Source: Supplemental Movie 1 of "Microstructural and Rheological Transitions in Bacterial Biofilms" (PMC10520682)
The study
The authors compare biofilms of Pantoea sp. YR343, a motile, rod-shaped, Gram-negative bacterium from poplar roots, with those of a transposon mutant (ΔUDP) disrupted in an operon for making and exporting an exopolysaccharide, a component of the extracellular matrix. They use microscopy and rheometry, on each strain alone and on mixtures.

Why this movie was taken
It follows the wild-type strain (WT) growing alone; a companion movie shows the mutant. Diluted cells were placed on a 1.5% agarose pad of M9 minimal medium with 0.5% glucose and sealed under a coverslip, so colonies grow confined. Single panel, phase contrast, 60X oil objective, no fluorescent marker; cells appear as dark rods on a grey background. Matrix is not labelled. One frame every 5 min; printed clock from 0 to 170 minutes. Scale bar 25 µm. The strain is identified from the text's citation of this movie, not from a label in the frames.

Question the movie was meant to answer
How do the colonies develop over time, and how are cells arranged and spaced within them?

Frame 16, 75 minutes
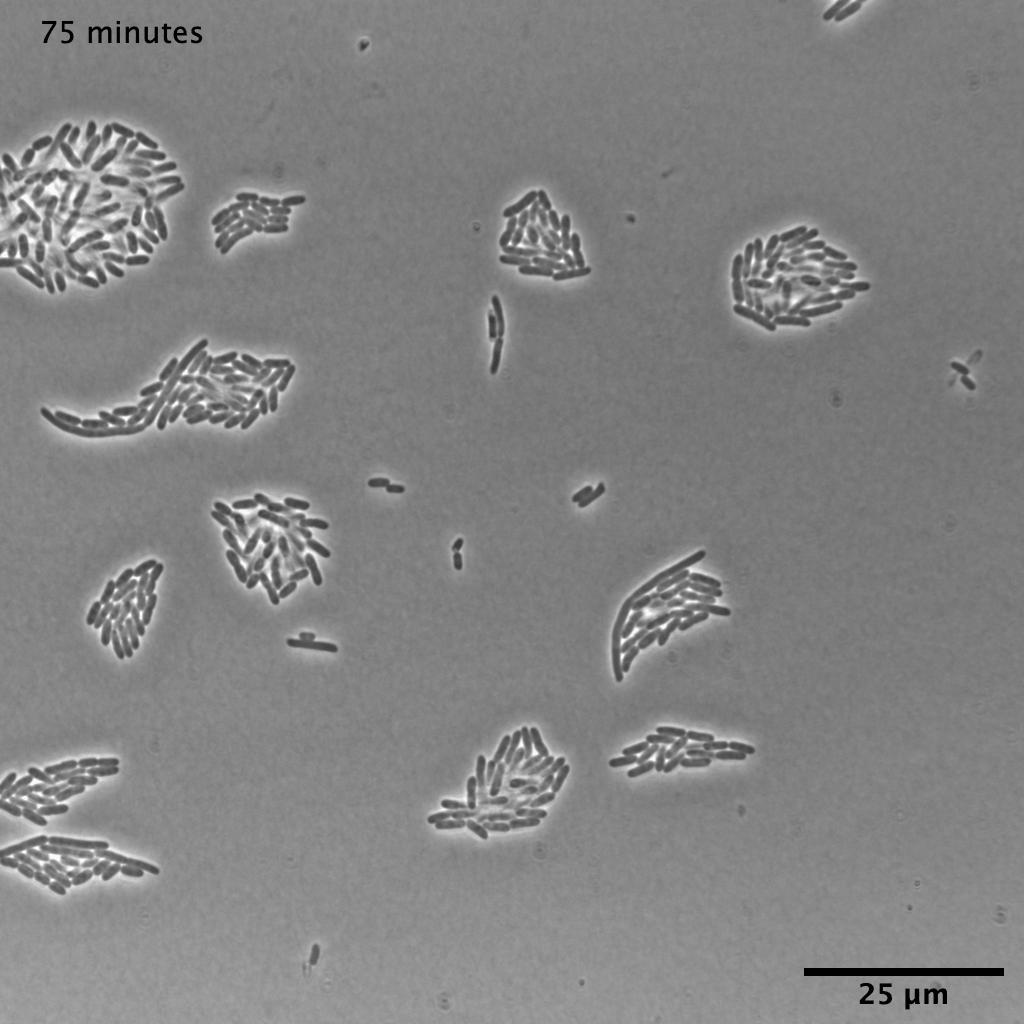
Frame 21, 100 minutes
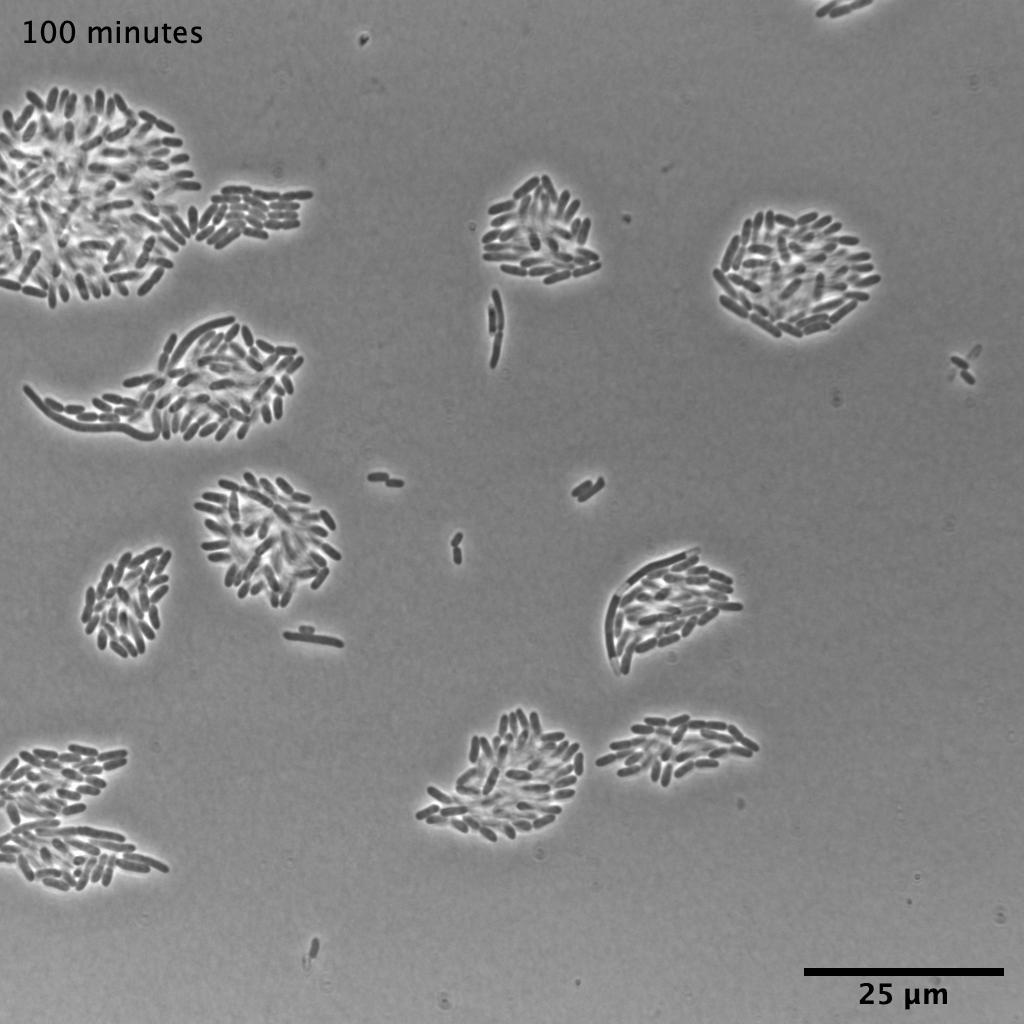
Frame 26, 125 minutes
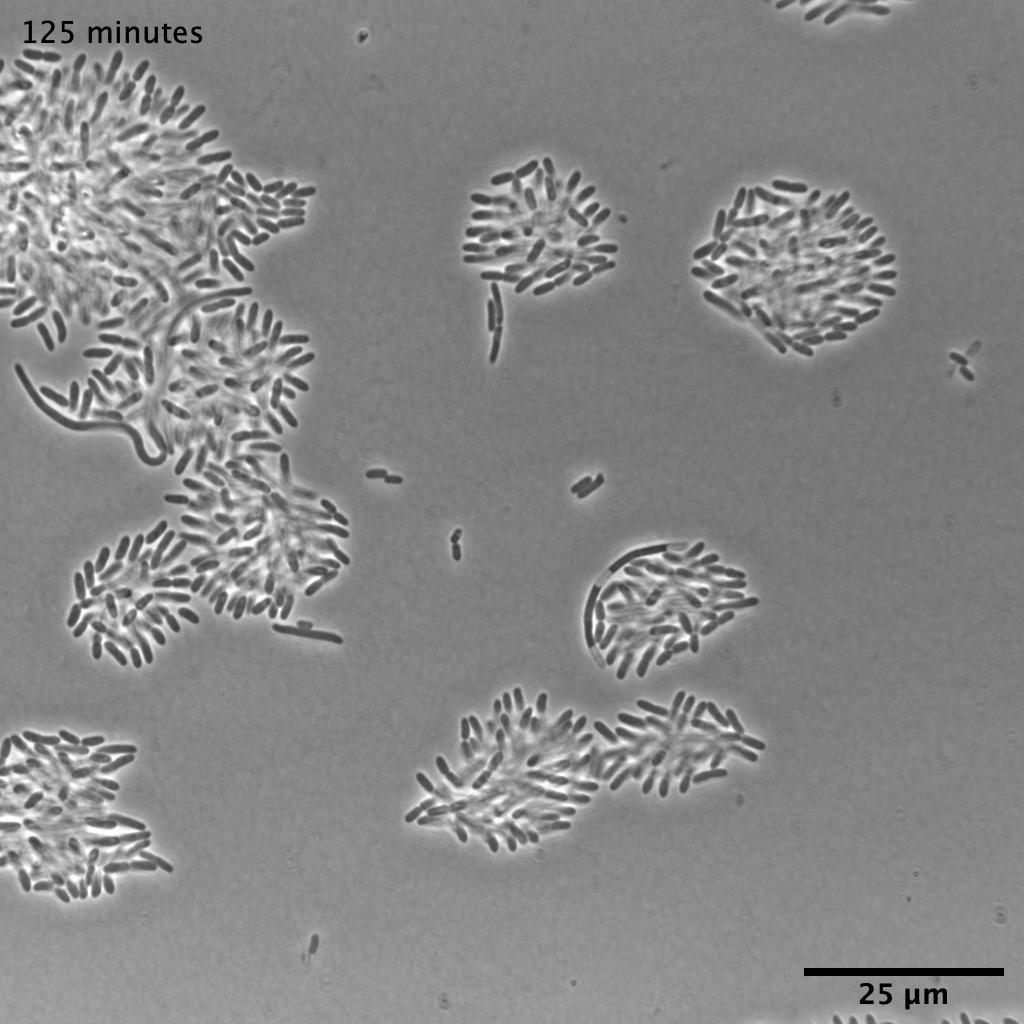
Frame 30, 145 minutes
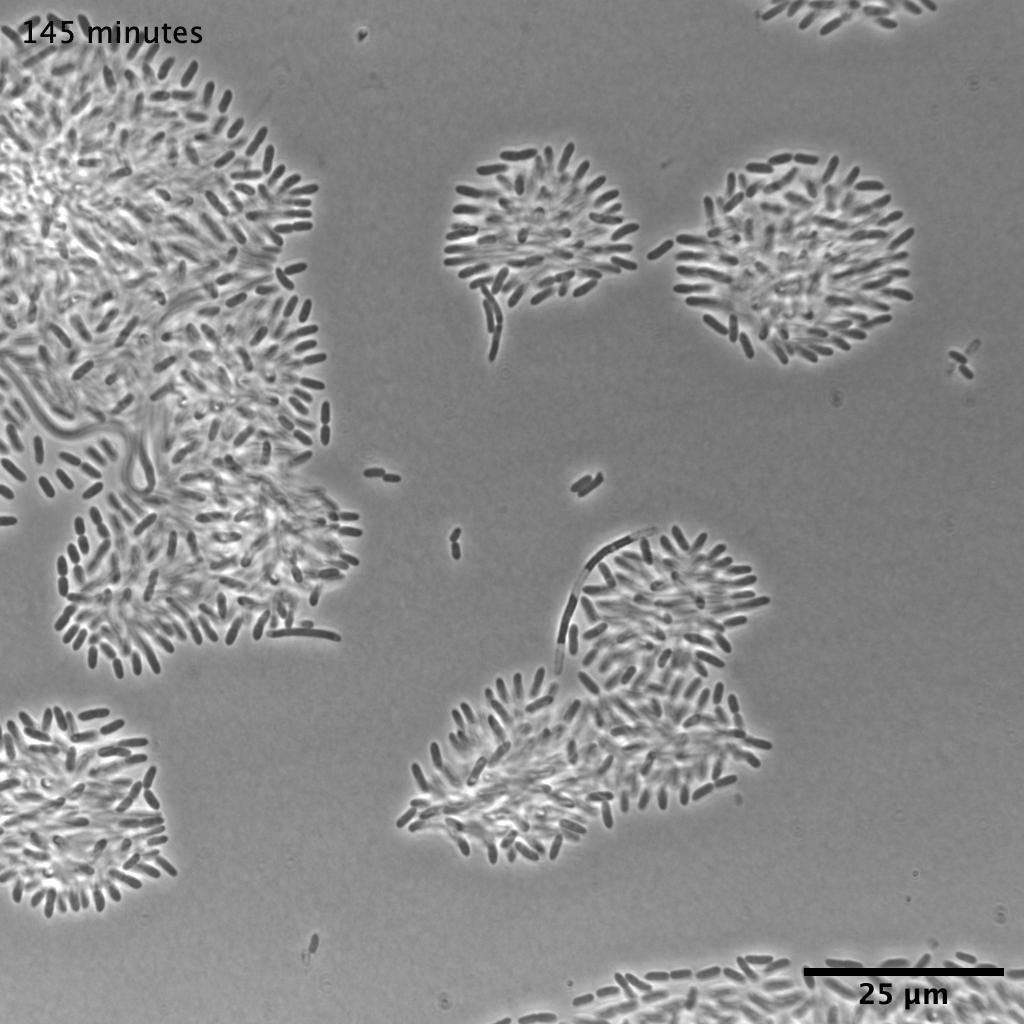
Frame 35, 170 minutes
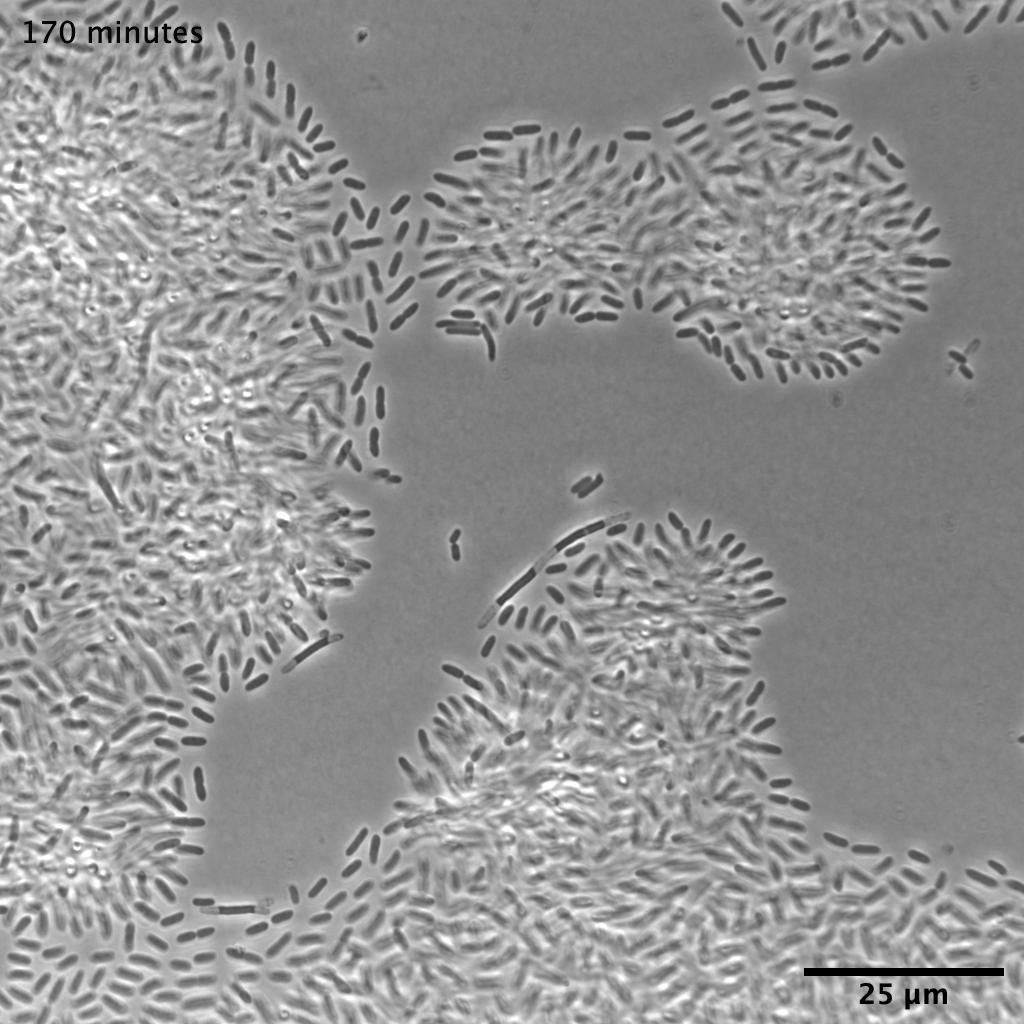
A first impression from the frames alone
Colonies switch late from compact, stacking growth to a fast, loosely spaced spreading film. Seen: covered area rises from about 35% to 60% of the field between 145 and 170 minutes, and part of this is a colony entering from outside. The upper right family alone rises 1.6–1.7-fold, against about 1.4-fold per 25 minutes earlier. The new margins are sharp, separated rods, and hazy interiors look flatter and more resolved by 165–170 minutes. Established: area growth of a confined colony should slow once cells enter a second layer. Inference: spreading is no longer set by elongation alone. Stacked cells may fall back into the plane, matrix may swell osmotically, a liquid film may form, or flagellar motility may switch on. Similar timing in separate colonies hints at a shared trigger such as density, a wetting film or a lifting coverslip.

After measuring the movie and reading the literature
Colonies loosen gradually; no sudden spreading switch shown
In one movie of wild-type bacteria under a coverslip, the two colony groups that could be followed late were each covering ground modestly faster by about 105–145 minutes, after a gradual build-up and not a sudden switch, which fits the matrix-linked loosening the paper already reports.

The cause of the late spread cannot be tested here: cell volume, colony height, matrix and water were not imaged, and there is one wild-type movie. What can be tested is whether colonies accelerate, when, and whether they do so together.

They accelerate modestly. Among complete colonies or merged groups, corrected area growth per 25 minutes has a median of 1.43-fold at 45–70 minutes (N=9), 1.48 at 75–100 (N=7) and 1.60 at 105–130 (N=3, all 1.58–1.62). Between the first two windows, 5 of 7 matched colonies rose and 2 of 7 fell. The first 25 minutes were already 1.54-fold (N=7), so the late pace is only slightly above the start. The first reader's stronger contrast came partly from outline bias and from a colony entering the field.

They do not switch together at 145 minutes. Only two groups could be followed past then. The upper-right family stays near 1.6-fold; the lower-middle group slows from 1.58 to 1.47. Interiors lose a little bright haze, but the rim loses contrast too.

The most economical explanation is already in the source paper. It reports wild-type cells moving apart after 100 minutes, with packing falling from about 0.45 to 0.325, while the exopolysaccharide mutant stays packed. Base growth multiplied by that dilution predicts 1.7–1.85-fold; 1.60–1.63 is measured, leaving room for cells lost to upper layers. This is an inference. My own dark-cell measure could not support it, because it fell in the mutant as well.

The mutant differs where it should: its colonies slow to 1.43, 1.32 and 1.20-fold (N=4, 2, 1). Slowing after a second layer forms is known for E. coli in this geometry, and matrix-driven osmotic swelling is known in Vibrio cholerae. Neither was measured here.

Lifted glass, liquid flow and motility have little support. Three of three clear stuck objects show no late step, and free margins creep at about 0.1 µm per minute. Tangential rim cells can arise from growth alone. None is strictly excluded at 5-minute intervals.

One lead remains. After 145 minutes, margins facing a neighbour outran the same colony's free margin in 14 of 17 overlapping comparisons, from four colony pairs; but at 135–145 minutes it was 0 of 3, and at 100–110 minutes already 9 of 12. That is inconsistent and unreplicated.

Overall, a modest, gradual acceleration is seen in few colonies, consistent with published loosening. The abrupt spreading-film reading is not supported.

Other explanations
1) Ordinary variation in growth rate (recovery from the mid-movie low). For: x1.54 at the start, 1.43 in mid-movie. Against: ΔUDP falls late while WT rises; needs no loosening although loosening is published. ~12%.
2) Stacked cells returning to the plane. For: slightly less bright interiors at frames 34–35. Against: hazy interiors and bright spots persist; rise precedes it. ~6% as main cause, possible minor part. Untested without height maps.
3) Coverslip or pad lifting at ~145 min. Against: no common onset (1 of 2 late groups slows), no step in debris contrast or stuck objects. Gap height was not measured. ~4%.
4) Flagellar motility. For: motile strain. Against: slow margins, ordered rim rows, no escaped cells noticed in open pad. A 5 min interval cannot exclude brief movement; no non-flagellated control. ~2%.
5) Liquid film flow. Against: three of three clear stuck objects stay put, though stuck objects are insensitive to weak flow. ~1%.
6) Measurement: the incoming colony inflates the whole-field rise, and outlines bias small colonies down; both contribute to the reader's 35-to-60% and 1.4-versus-1.6 contrast.

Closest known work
PMC10520682 (source, opened): nearest; same movie, same loosening at the same time. Differs: plots packing, not area rate. 
PMC5569112 (V. cholerae, passages opened): matrix osmotic pressure swells and expands colonies and needs EPS; other species and geometry. 
PMC4208374 (E. coli under agarose, passages opened): same geometry without this matrix; area growth slows once a second layer forms, as ΔUDP does here, and colliding colonies often invade agarose where they meet. 
PMC6180060 (E. coli, passages opened): tangential rim cells arise by growth alone, so they do not imply a wetting film. 
PMC13293705 (Cupriavidus, first part opened): growth towards another species by chemical cue, over days. 
Left as new: only the modest area-rate measurement and an unproven neighbour-facing bias.

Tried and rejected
Whole-field area: the incoming colony contributes. Abrupt switch at 145 min: rejected by individual groups. Dark-cell fraction as proof of loosening: failed its control, because it falls in ΔUDP too; in the lower-middle group dark area even shrinks, x0.96 over 130–155. One-frame margin advance was too coarse and counted merges; replaced by checks. The pooled threefold gap effect in a check assigns merged rays half the gap, so both faces get credit; I do not rely on its size. Phase correlation on dividing or engulfed objects gave meaningless jumps. A check returned no output and was rerun as a check.

